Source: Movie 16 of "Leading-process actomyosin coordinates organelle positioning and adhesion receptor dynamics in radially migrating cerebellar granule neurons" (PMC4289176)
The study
The authors culture granule neurons from the cerebella of 7-day-old C57BL6 mice, make them express fluorescent probes, film them migrating along glial fibres, and test what myosin II and F-actin do in the positioning of organelles and adhesions.

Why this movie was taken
It is a drug experiment on one migrating neuron, filmed before and after 100 µM blebbistatin, an inhibitor of myosin II motor activity, is added to the bath. Green is Arl13b-Venus, marking the primary cilium; red is H2B-mCherry, marking the nucleus and used to follow the cell body. The glial fibre is not labelled. Single panel, spinning-disk confocal. The figure legend gives 18 min of filming before the drug and 28 min after; the methods give 24 and 36 min for such experiments, so the exact moment of addition is unsure. Frames are about 2 min apart; the clock (h:min:s) runs from 00:01:15 to 00:47:14. Scale bar 10 µm.

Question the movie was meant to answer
How do the primary cilium and the nucleus move before and after blebbistatin is added, and does their movement differ between the two periods?

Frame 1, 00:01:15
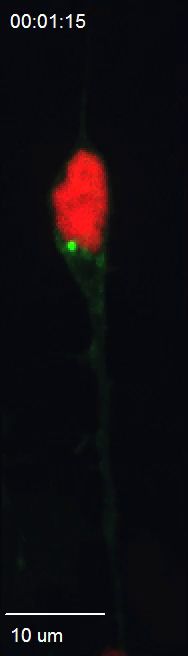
This is a cerebellar granule neuron in the bipolar form it takes for migration along a glial fibre, which is unlabelled here and so has to be inferred. A tapered cytoplasmic cone narrows into a long, thick process bearing short side branches, probably the leading process, while a hair-thin trailing process leaves the opposite pole. H2B-mCherry fills the nucleus, which takes up nearly all of the soma. Arl13b-Venus concentrates in the primary cilium, with a weaker haze of probe outlining the rest of the cell.

The cilium grows from the mother centriole, so it also roughly reports the centrosome. In other work on these neurons, the centrosome often advances into the proximal leading process before the nucleus follows, with microtubules, dynein and actomyosin all implicated. Blebbistatin will test whether myosin II motor activity is needed to move cilium, nucleus or both.

In this pre-drug frame, the nucleus is elongated along the migration axis, about 10 by 5–6 µm, and the cilium lies against its leading face, off to one side, rather than ahead in the process. The cell is therefore polarised, with its two organelles close together, perhaps between steps. One frame cannot show whether it is moving; the coming pre-drug frames must set that baseline.

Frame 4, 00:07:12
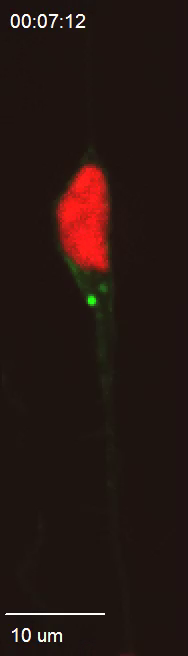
The neuron is migrating, and its cilium has moved ahead of the nucleus before any drug is expected. The cilium starts beside the leading face of the nucleus, shifts about 2 µm forward and toward the cell's axis, pauses, then jumps roughly 3.5 µm into the cytoplasmic cone by 07:12. The nucleus follows the same axis but gains only about 1.5–2 µm, with a slight backward shift during the pause, so the cilium now leads its front edge by about 3 µm. This direction supports the thick process being the leading one.

If the cilium reports the centrosome faithfully, the cell is probably pulling it forward through dynein on microtubules, actomyosin flow in the leading process, or both. The nucleus stays elongated, with its front tapering toward the process, consistent with a forward pull but not proof of one. The fainter processes at 07:12 coincide with a raised background, so they need not mean retraction.

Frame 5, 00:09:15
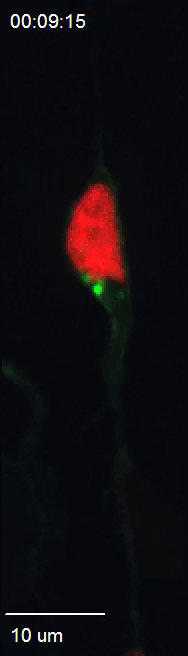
The nucleus is catching up with the cilium, closing most of the gap that opened in the previous step. Its rear advances about 2 µm and its front about 1 µm, so it becomes slightly shorter and broader. The cilium meanwhile slips back roughly 1 µm, and its lead over the nuclear front falls from about 3 µm to under 1 µm. The whole cell also shifts sideways, probably through drift, but drift cannot explain the two organelles converging.

The cilium therefore moves both ways even before the drug is expected, so a backward slip later would not by itself indicate a blebbistatin effect. A force coupling nucleus and centrosome, perhaps dynein on perinuclear microtubules, could draw them together. The greater advance at the nuclear rear also fits contraction behind the nucleus, but neither force is visible here. The leading process is clear again now that the background has fallen, so its earlier fading was not retraction.

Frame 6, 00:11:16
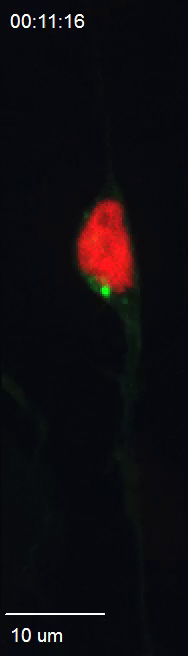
The nucleus has finished catching up with the cilium, so the two-step cycle is back near its starting arrangement. The nuclear rear comes forward about 1.7 µm and its front about 1 µm, while the cilium barely advances. Its lead of just under 1 µm is gone, and it now sits level with the nuclear front, tucked against one side. The nucleus again shortens slightly, as in the last interval, so its rear is still closing on its front. This fits contraction behind the nucleus or recoil of a stretched nucleus, but does not separate them.

The whole cell shifts sideways again, and a neighbouring process also seems to move in the direction of migration, so some of the nuclear advance may be drift. The lost lead cannot be, since drift would carry both organelles equally. Without the drug, then, this neuron separates and rejoins its cilium and nucleus within minutes, the baseline to compare with blebbistatin.

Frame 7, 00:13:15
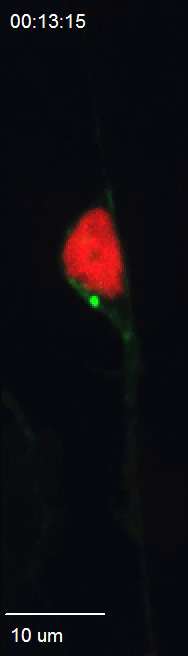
The cell body is still creeping forward, but slowly, and its cilium is edging ahead of the nucleus again. The cilium gains about 1 µm along the axis, the nuclear rear about 0.8 µm and its front about 0.5 µm. The cilium, level with the nuclear front before, now sits a few tenths of a micron ahead with a thin gap between them. That may be the start of another centrosome advance, but it is too small to call a step.

The nucleus becomes rounder, slightly shorter and about half a micron wider, so tension along the axis has probably eased since the last step. The soma also moves over 1 µm sideways while the nearby leading process hardly shifts, leaving a sharper bend where they join. Whole-cell drift, suggested earlier, therefore cannot fully explain this sideways movement; the soma is probably swinging about its processes. The cilium shares most of that swing, staying close to the nucleus.

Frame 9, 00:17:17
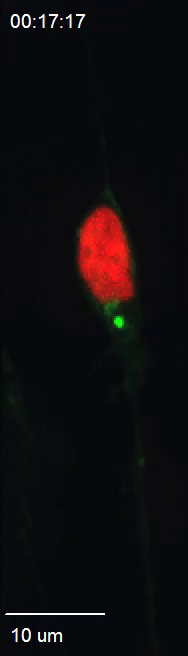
The neuron has started a second two-step cycle, with its cilium again leading, which confirms the hint at 13:15. At first the cilium barely moves while the nucleus edges forward and draws level. Within the next 2 minutes the cilium advances about 1.8 µm and swings toward the cell's axis, ending nearly 2 µm ahead of the nuclear front. The nuclear front holds its place while its rear slips back about 1 µm, leaving the nucleus longer and slightly narrower. The cilium therefore separates by its own movement, probably with the centrosome.

A diffuse Arl13b-Venus patch moves with the cilium and now spans the gap to the nucleus, perhaps membrane near the centrosome, such as Golgi. The soma swings back into line with its leading process, straightening the bend, and the cone broadens ahead of the cilium. This fits renewed pull from the front, though no force is visible. By either stated timing this should still be before the drug, so it strengthens the baseline.

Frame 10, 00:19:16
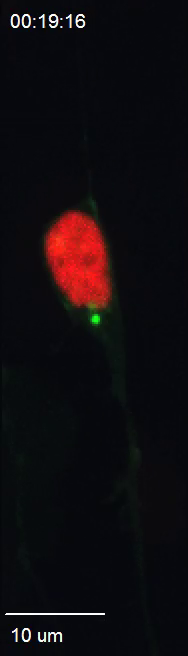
The nucleus is starting to close on the cilium, the second half of the cycle that began at 17:17. Its front advances about 0.7 µm and its rear about 0.4 µm, while the cilium stays nearly still along the axis, so its lead falls from about 2 µm to just over 1 µm. The nucleus does not shorten as it did in the first catch-up, so this step gives no sign of contraction behind it. Instead it broadens by about 0.7 µm and its outline grows by nearly a fifth, probably because the cell rolled or came into better focus as it swung, so the small advance is near the limit of what can be trusted. The Arl13b-Venus patch bridging nucleus and cilium narrows as they converge.

The soma also swings 2–3 µm sideways, carrying the cilium with it, while the distal leading process barely moves. The bend seen at 13:15 returns and the cone looks slimmer, probably because the cell body is pivoting about better-anchored processes.

The legend's 18-minute count would put blebbistatin here, but the movie's own title card and the methods both put it after 25:17. I therefore read this as untreated behaviour, and similar convergence and swinging occurred earlier.

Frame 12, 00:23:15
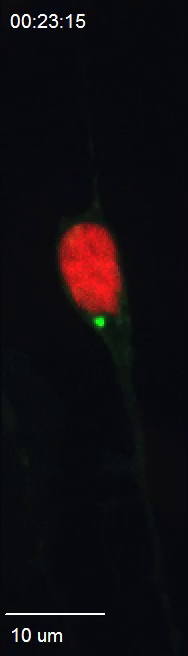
The nucleus continues to catch up with the cilium, mostly late in the interval. Nucleus and cilium first barely move forward. The nuclear rear then advances about 1 µm and its front about 0.5 µm while the cilium stalls, leaving the two almost touching. The nucleus shortens from about 9.9 to 9.2 µm. Rear-led shortening, absent at 19:16, has returned, as in the first catch-up, and again fits either contraction behind the nucleus or elastic recoil. A shallow wedge of cytoplasm begins to open between the back of the nucleus and the back of the soma.

The distal process now shifts sideways with the soma, so drift probably contributes. The cilium shifts sideways less than the nucleus and ends off-centre. The diffuse Arl13b-Venus patch no longer bridges cilium and nucleus but lies beside them in the cone, so it is not tightly tied to the cilium.

By the movie's title card and the methods the cell is still untreated, so the cilium's 6-minute stall belongs to the baseline. It made almost no net advance for about 8 minutes between its first two steps (07:12 to 15:17), so a pause of this length is ordinary for this cell.

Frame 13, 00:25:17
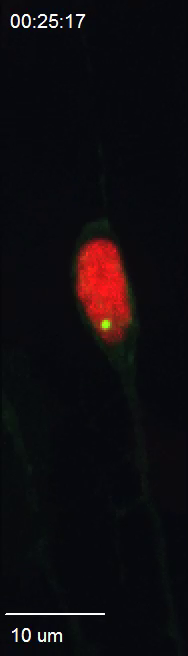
The nucleus has overtaken the cilium for the first time in this movie. Its front advances nearly 3 µm and its rear about 1.5 µm, while the cilium gains only a few tenths of a micron. The cilium now overlaps the nucleus between 1 and 2 µm behind its leading edge, presumably lying above or below it. Cell rolling or a shift in focus could exaggerate the overlap, since the nuclear tip is faint and the leading process also looks thinner.

The nucleus lengthens from about 9.3 to 10.1 µm and narrows by almost 1 µm, the reverse of the rear-led shortening before. The cap of Arl13b-Venus-outlined cytoplasm behind it, already starting to open at 23:15, widens to about 2 µm. The back of the soma comes forward too, but less than the nucleus, so the nucleus is partly sliding inside the soma and partly carried with it. This front-led advance suggests pull from ahead or squeezing through the cone. A pull focused only on the cilium base could hardly carry the nucleus past it. In other granule cells, dynein and kinesin-1 act on the nucleus itself through Nesprin-2 (PMC11310688), which could drive such a move.

By the title card and the methods this is the last time point before blebbistatin, so the overtaking belongs to the untreated cell. It is not evidence that the drug uncouples nucleus from cilium.

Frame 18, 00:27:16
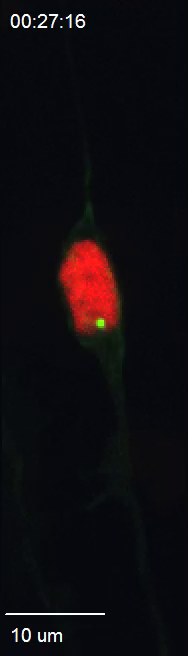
The nucleus gives back part of its overshoot, and forward migration stalls for this interval. Its front retreats about 0.8 µm while its rear holds, shortening it from about 10.1 to 9.3 µm and turning the tapered tip blunt. Earlier shortening came from the rear closing in, so this looks more like elastic recoil once pull or squeezing at the front eases. The tip was already faint, so tilt out of focus could exaggerate the retreat.

The cilium stays put along the axis but remains over the nucleus, now about 1 µm or less behind its front. The soma and both its own and a neighbouring process shift sideways together, mostly drift; the cilium shifts less and ends near one flank of the nucleus. Cytoplasm behind the nucleus now tapers into a clearer trailing process. Well ahead of the nucleus, about 11–16 µm from its front, a thin stretch of the leading process flares into a flat fan with a short side branch.

The movie's title card places the addition of blebbistatin between 25:17 and this frame, as the methods' 24 minutes also imply, so the drug has acted for 2 minutes at most. Lower front tension and a spreading, branching process would both fit loss of myosin II activity, but pauses, backward slips and short-lived side veils and branches also occurred before it.

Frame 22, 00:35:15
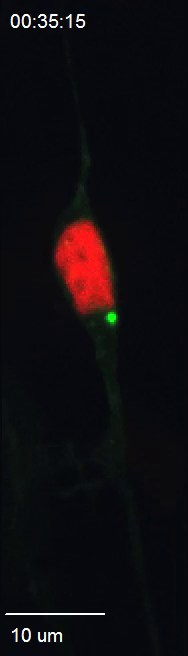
The nucleus now slides backward as a unit, reversing migration instead of starting a new cycle. Front and rear both retreat about 2 µm at nearly constant length, about half of it in the first 2 minutes and little in the last 2. The elastic recoil suggested at 27:16 therefore cannot explain it alone. The back of the soma retreats by about 2 µm as well, and the fan in the leading process moves back by about 1.4 µm. Neighbouring structures shift only 0.1–0.6 µm, so the cell itself is probably slipping or shortening toward its rear, with drift a smaller part.

The cilium retreats only about 0.6 µm overall, then stalls, so it stays nearly fixed relative to the surroundings. It emerges at one corner of the nuclear front because the nucleus withdraws, not because the cilium steps forward.

The leading process remains active while the soma reverses. Its fan sends out side branches that fork into a web and by about 31:16 appear to reach the neighbouring process. In other neurons, blebbistatin makes axon shafts sprout protrusions and branches (PMC3994028), so this may be a drug effect, though this process also made smaller, short-lived branches before.

Blebbistatin has now been present for 8–10 minutes. Loss of forward movement in both organelles fits a need for myosin II, perhaps in traction or actomyosin flow. Microtubule motors could still move the nucleus back: backward steps are common in untreated granule cells (PMC11310688), but here no forward move offsets them.

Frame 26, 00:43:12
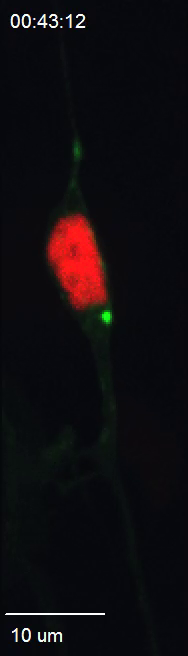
The nucleus and cilium have now largely stopped, and the cell starts no new two-step cycle. The nucleus creeps back only about 0.5 µm in 8 minutes, at constant length. The branched part of the leading process and a blurred patch in the background shift back by about as much, so drift can account for this creep and the true retreat has probably ended. The cilium wavers by a few tenths of a micron with no net advance. The modest sideways shift, mostly shared by both, looks like drift or pivoting.

Before the drug, the cilium took two clear forward steps about 10 minutes apart; it has taken none since 17:17. The first 8 minutes of that gap were untreated and matched its earlier pause, but it has now taken no step for a further 16 minutes or more in blebbistatin. This strengthens the case that myosin II activity is needed to move both organelles, though a single cell leaves room for a spontaneous pause or phototoxicity.

The cell is not inert. The web of side branches from the leading process persists rather than being withdrawn, and a broad bright lobe lies where it meets the neighbouring process, although its owner is unclear. A small swelling in the trailing process also brightens with Arl13b-Venus from about 39:11. This is probably membrane or cytoplasm collecting there, perhaps as cortical tension falls, and not a second cilium.

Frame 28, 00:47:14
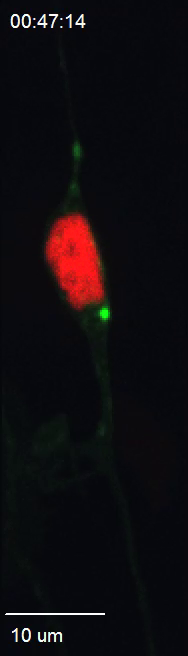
The neuron remains arrested to the end of the recording, 20–22 minutes into blebbistatin. The nucleus neither advances nor slips further, so its earlier retreat has ended. Two dark H2B-mCherry-poor patches, probably nucleoli, keep their places, so it shows no obvious rotation either. The cilium slips back about 0.3 µm in the first 2 minutes and then holds, no more than its earlier wavering.

Over the whole movie, cilium and nucleus first advance in alternating steps, a net 8 µm or so in 24 minutes. In the drug, both lose forward movement for 20 minutes, with the nucleus retreating farther before it stops. This supports myosin II powering or permitting both movements, rather than only one. It cannot say where myosin acts. Without washout or an untreated cell, spontaneous arrest or light damage remains possible, the more so because blue light makes blebbistatin itself phototoxic (PMC4886532). The bipolar shape, trailing-process swelling and branched web on the leading process all persist, so the cell has stalled without visibly collapsing.

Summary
A granule neuron migrates along a glial fibre (unlabelled here) by alternately moving its centrosome and nucleus; the primary cilium, marked by Arl13b-Venus, roughly reports the centrosome. In other work, dynein and actomyosin power these moves (PMC5331215), but neither is visible here. By 07:12 the cilium has stepped into the leading cone, about 3 µm ahead of the nucleus, which catches up by 11:16. A second cilium step by 17:17 opens a lead of about 2 µm. The nucleus then closes in and by 25:17 overtakes the stalled cilium. The movie's title card places blebbistatin between 25:17 and 27:16, so all of this is untreated behaviour. In the drug the nucleus slides back, mostly by 35:15, ending about 2.5 µm behind its 27:16 position. The cilium slips back about 1 µm, so it re-emerges ahead only because the nucleus withdraws. The leading process meanwhile flares and grows a lasting web of side branches. From 43:12 to 47:14 both organelles are nearly still, and the cell remains bipolar.

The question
The two periods differ clearly. In the 24 minutes before the drug (01:15 to 25:17), nucleus and cilium advance in alternating steps, by about 8.6 and 7.8 µm. In the 20 minutes after it (27:16 to 47:14), neither advances: the nucleus loses about 2.7 µm and the cilium about 1 µm. This supports a need for myosin II activity in moving both. The 24 minutes match the methods rather than the legend's 18, which would put the drug near 19:15. The cilium's last step ended at 17:17, but its 8-minute pause before the drug is like the one between its first two steps. In another movie of the paper (Movie 11), an untreated neuron's cilium makes no net advance for over 20 minutes while its nucleus travels about 25 µm, so a stalled cilium alone is not diagnostic. Here both organelles stop together. In the paper's Movie 6, a second treated neuron, followed by its Golgi and nucleus, slows from about 12 µm in 18 minutes to about 3 µm in 26, without the backward slide. Drift, spontaneous arrest and light damage, which blue light worsens with blebbistatin (PMC4886532), remain possible in one cell without vehicle control or washout.

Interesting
First, the untreated nucleus overtakes a stalled cilium (25:17). Pull focused on the centrosome may therefore not be the only force moving it; dynein and kinesin-1 can act on the granule-cell nucleus through Nesprin-2 (PMC11310688). I am moderately sure of the overlap, but rolling or a focus change could exaggerate it. Filming in 3D with a centrosome marker, with and without Nesprin-2, would test this.

Second, the nucleus slides back at nearly constant length (27:16 to 35:15). The branched part of the leading process moves back by about 1.4 µm and neighbouring structures by 0.1–0.6 µm, so cell slippage contributes and drift explains only part. Myosin II may help hold advances through traction or adhesion. Confidence is low to moderate, since the other treated cell did not slide back. Labelled glia, adhesion imaging and washout would separate these.

Third, while the soma is arrested, the leading process spreads into a fan by 27:16 and its side branches form a web that appears to reach a neighbouring process by about 31:16 and persists. Earlier branches were smaller and brief. Loss of myosin II can release protrusion and branching in other neurons (PMC3994028), so the drug may stop organelle movement but not outgrowth. An Arl13b-Venus-rich swelling also brightens in the trailing process from 39:11. Both are clear, their cause is not. Actin, membrane and cytosol markers, with vehicle-treated cells, would test it.

